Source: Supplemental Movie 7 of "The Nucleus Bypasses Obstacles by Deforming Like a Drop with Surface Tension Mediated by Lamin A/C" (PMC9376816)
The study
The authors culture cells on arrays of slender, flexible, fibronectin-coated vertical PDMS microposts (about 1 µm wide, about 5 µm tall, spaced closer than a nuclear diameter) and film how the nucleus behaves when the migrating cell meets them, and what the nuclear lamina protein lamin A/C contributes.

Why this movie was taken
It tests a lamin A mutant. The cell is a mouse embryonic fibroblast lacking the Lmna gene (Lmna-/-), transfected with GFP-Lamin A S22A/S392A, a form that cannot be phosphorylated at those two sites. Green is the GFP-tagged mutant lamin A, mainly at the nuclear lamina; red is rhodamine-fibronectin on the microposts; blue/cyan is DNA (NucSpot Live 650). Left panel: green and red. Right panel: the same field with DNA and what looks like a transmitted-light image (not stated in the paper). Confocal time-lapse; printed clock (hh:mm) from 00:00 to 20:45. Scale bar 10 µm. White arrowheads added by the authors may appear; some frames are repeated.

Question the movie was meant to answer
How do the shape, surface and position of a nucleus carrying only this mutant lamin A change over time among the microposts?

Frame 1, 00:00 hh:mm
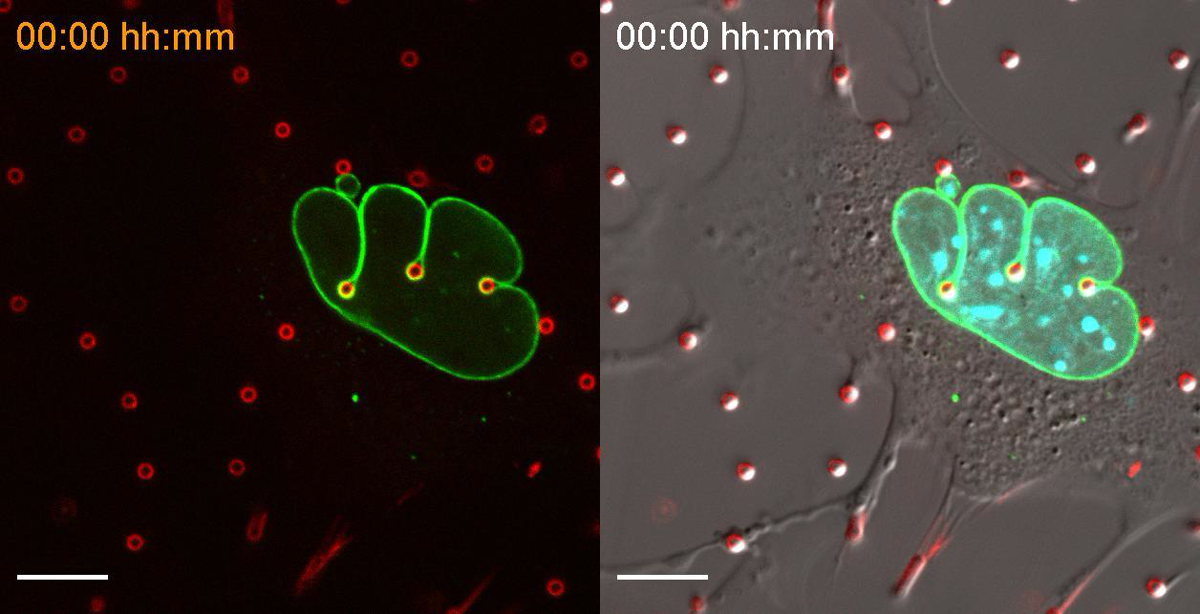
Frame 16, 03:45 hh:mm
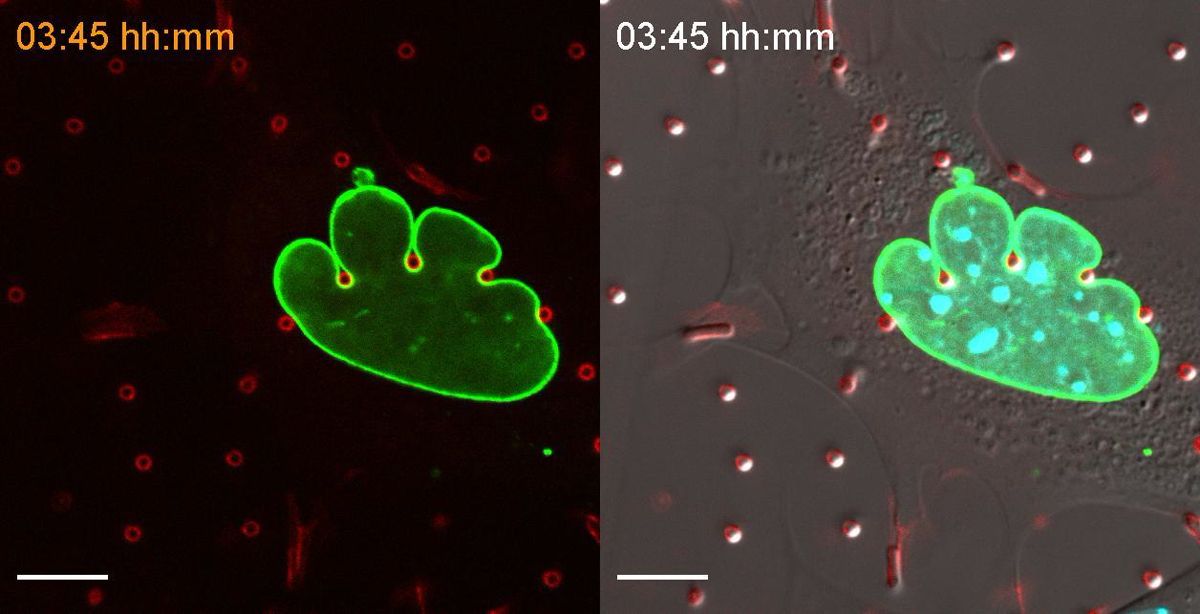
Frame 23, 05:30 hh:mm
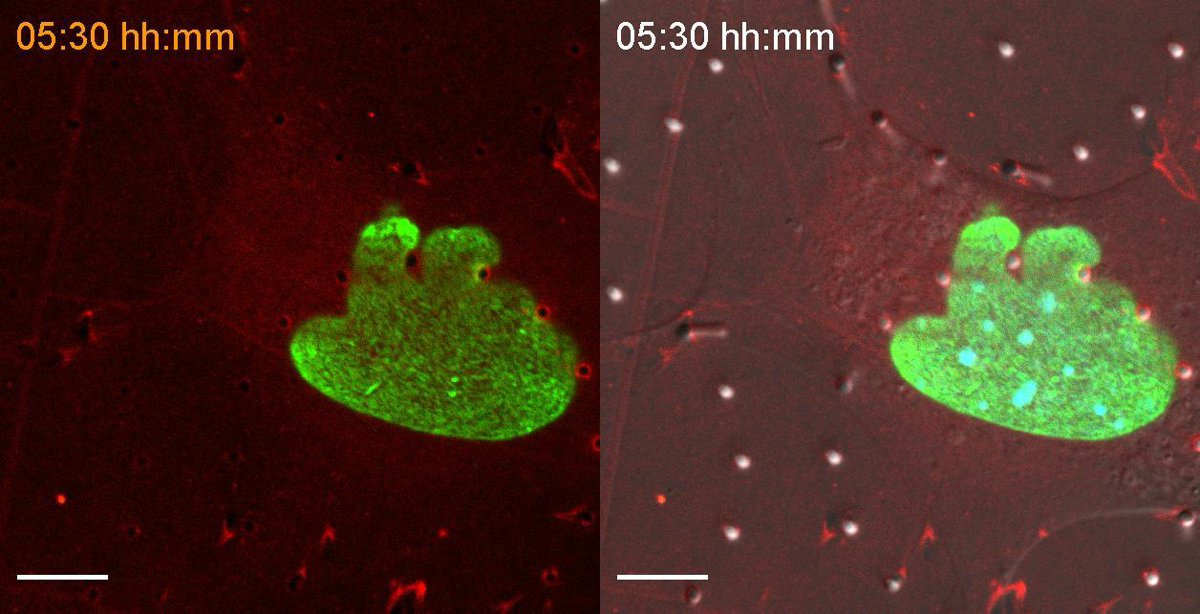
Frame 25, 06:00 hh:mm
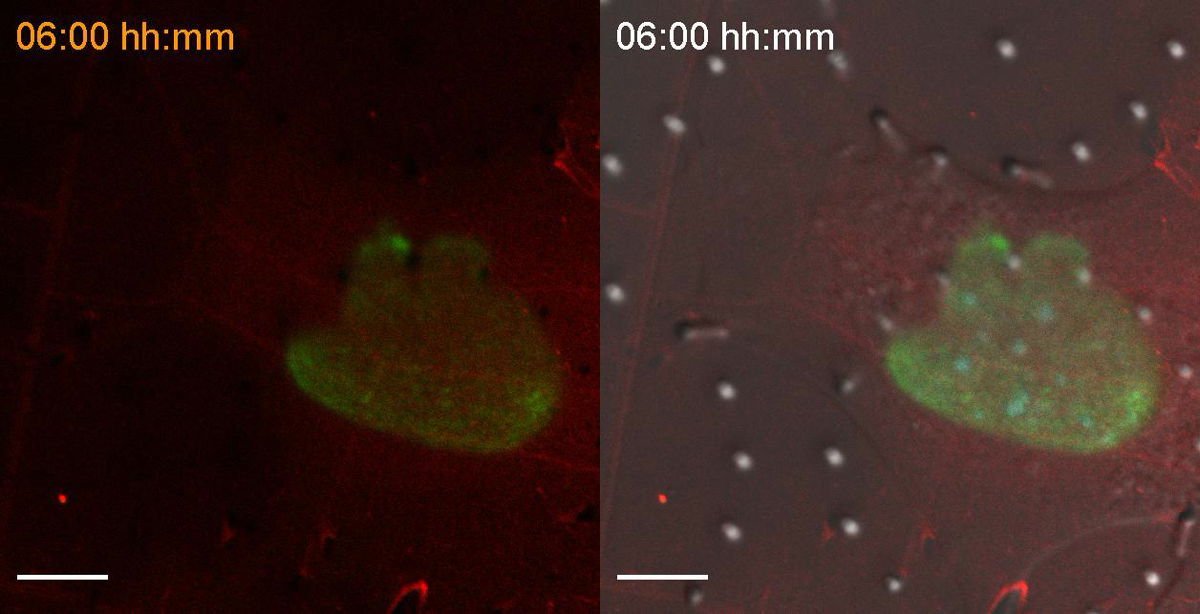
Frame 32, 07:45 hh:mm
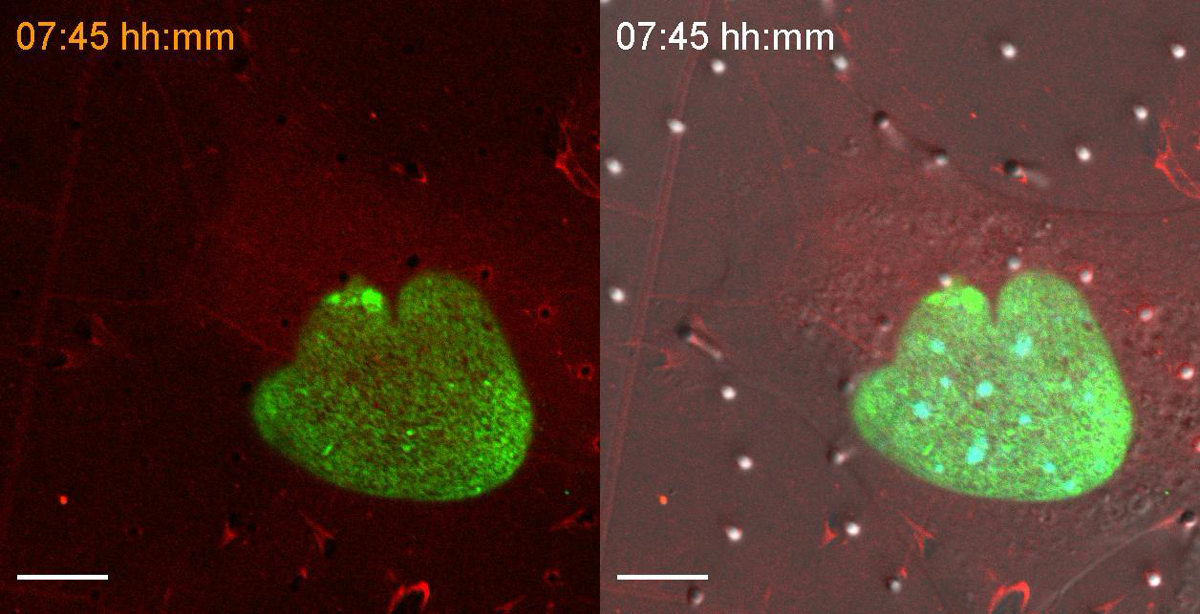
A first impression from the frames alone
An attached micronucleus or bleb may leave the scar where the nucleus later herniates. Seen: a hollow lamin-ringed body with DNA sits by the lobes at 00:00, rides to the middle lobe's tip, and is crumpled by 03:45. Bright GFP-lamin A clumps mark that lobe's tip from 07:45, with lacy lamin-poor surface near them by 11:30, hours before compression. That tip bulges at 15:30 and 17:30. Known: micronuclei and blebs often have defective lamina. Inference: an old envelope defect could pull lamin into clumps and deplete the neighbouring surface, so the later failure site was set early. Defocus between about 05:30 and 07:15 breaks the lineage.

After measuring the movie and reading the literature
Does an attached micronucleus mark later nuclear bulging?
In one mutant-lamin nucleus, a small DNA-containing satellite sat on a lobe whose edge became thick and clumped, and four later bulges appeared on that side, but the first two were away from the clumps and one was on another lobe, so the satellite is not shown to have set the failure site.

First, what is missing: whether satellites predict hernias needs many nuclei in full stacks. Here there is one, and no other movie shows the sequence (0 of 3 opened). The tests I could run came out mixed.

The early observation holds with a correction. A lamin-ringed sphere 2-2.8 µm wide, filled with bright DNA, sits over a cleft between two lobes and moves onto the second lobe's tip. From 03:30 to 04:45 it shrinks, and its DNA signal falls from 139 to 10 units while the nucleus barely changes. That looks like collapse of a micronucleus or bud, although in one plane the DNA could have moved out of view.

The clumps are a separate structure. The rim beside the body widens from 4 to 7-9 px by 02:15, while the body is still a smooth ring. From 05:15 two bright patches flank a distinct dim body. A similar bump lies beside them at 07:45-10:15, but the plane is lost between about 06:00 and 07:30, so its identity is inferred.

One result goes against my own first measurement. The neighbouring first lobe also brightens 2.6-fold, the same as the rim right of the body; the bottom rim gains 1.9-fold and the third lobe 1.5-fold. Saturation blunts this comparison. A wild-type lamin A nucleus in Movie 6 shows similar relative rim variation. Thickening is therefore not specific to the body.

By 11:30 the lobe next to the clumps is lacy. Of four scored bulges, two at 14:30 are away from the clumped tip, 6.8 and about 5 µm from the nearest clump, the marked one on the lacy lobe. Two later ones, at 15:30 and 17:30, are at that tip. In its favour, only 7-25% of the perimeter lies as close to a clump as each bulge, so bulges favour this pole, although they are not independent. The first three hold diffuse GFP without measurable DNA.

The paper reports the blebbing and rupture, not the body, the patches or the choice of site. Figs 6C and S2A show them unmarked, and 3 of 5 mutant nuclei in S2A have gapped rims without an obvious satellite. A repair scar is unlikely, since lamin A S22A did not accumulate at laser ruptures. Blebs as persistent rupture sites are known, as are interphase buds with a broken lamina at the base.

Seen: satellite, uneven lamin and later bulges on one pole of one nucleus. Untested: any causal link. I favour uneven mutant lamina, with the satellite a possible but unproven contributor.

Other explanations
1. The body sets the later failure site (the reader's idea), about 15%. For: widest rim at its seat, 2 of 4 bulges at that tip, all 4 on that pole. Against: the first two bulges are 5-6.8 µm from clumps, one on another lobe; lobe 1 thickens equally (2.6x) without carrying the body; lineage gap; n=1.

2. An earlier unseen rupture leaving a lamin repair scar, about 10%. For: A-type lamins gather at ruptures and a scar has been proposed (PMC8909658). Against: lamin A S22A did not accumulate at laser ruptures (PMC9617480); no bulge is seen before thickening.

3. Local folding or compaction of the lamina on retracting lobes, about 15%. For: both upper-left lobes thicken; patches enlarge as the lobe shortens (frames 20-23). Against: thickening starts at about 02:00, while the second lobe is long and smooth.

4. Focal plane or saturation alone, about 5%. For: the plane drops, and rim pixels saturate. Against: widening is seen in sharp frames while lobe 3 and the bottom rim stay at 4-5 px.

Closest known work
Nearest opened: PMC13761373 (passages). Nuclear blebs form first, are plastic and are persistent sites of repeated rupture. Same: an earlier local abnormality precedes rupture at that place. Different: NLS-GFP blebs, not a DNA-containing, lamin-ringed satellite with lamin plaques.
PMC3206950 (opened, passages): interphase budding makes micronuclei through lamina breaks, with dense lamin B1 at the stalk. Same: satellite, local lamina break and dense lamin at its base. Different: lamin B1-negative buds in a tumour line; the passages read do not report a later hernia there.
PMC8909658 (opened, passages): mobile A-type lamins are recruited to ruptures; a reinforced scar is speculated, which would strengthen rather than weaken.
PMC9617480 (opened, passages): lamin A S22A does not accumulate at laser ruptures; lamin A/C plaques and protrusions after lamin B1 loss are cited.
PMC8928808 and PMC8080619 (search abstracts only): curvature dilutes lamin B and favours rupture; micronuclei rupture often.
What is left as new: only the order satellite, thick rim, later bulges on the same pole, in one S22A/S392A nucleus.

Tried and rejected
Body becoming the clumps: rejected, both seen together at frames 22-24. Thickening unique to the body's lobe: rejected on re-measurement, lobe 1 gains 2.6x too. All hernias at the clumped tip: rejected, 2 of 4. DNA in the hernias: none above cytoplasm in the three at 14:30 and 15:30. Tracking the body through frames 25-31: signal too low. Rim variation as mutant-specific: not supported, Movie 6 shows similar relative spread, though folds at its posts may contribute. Clump areas over time: not compared, because of focus and saturation.

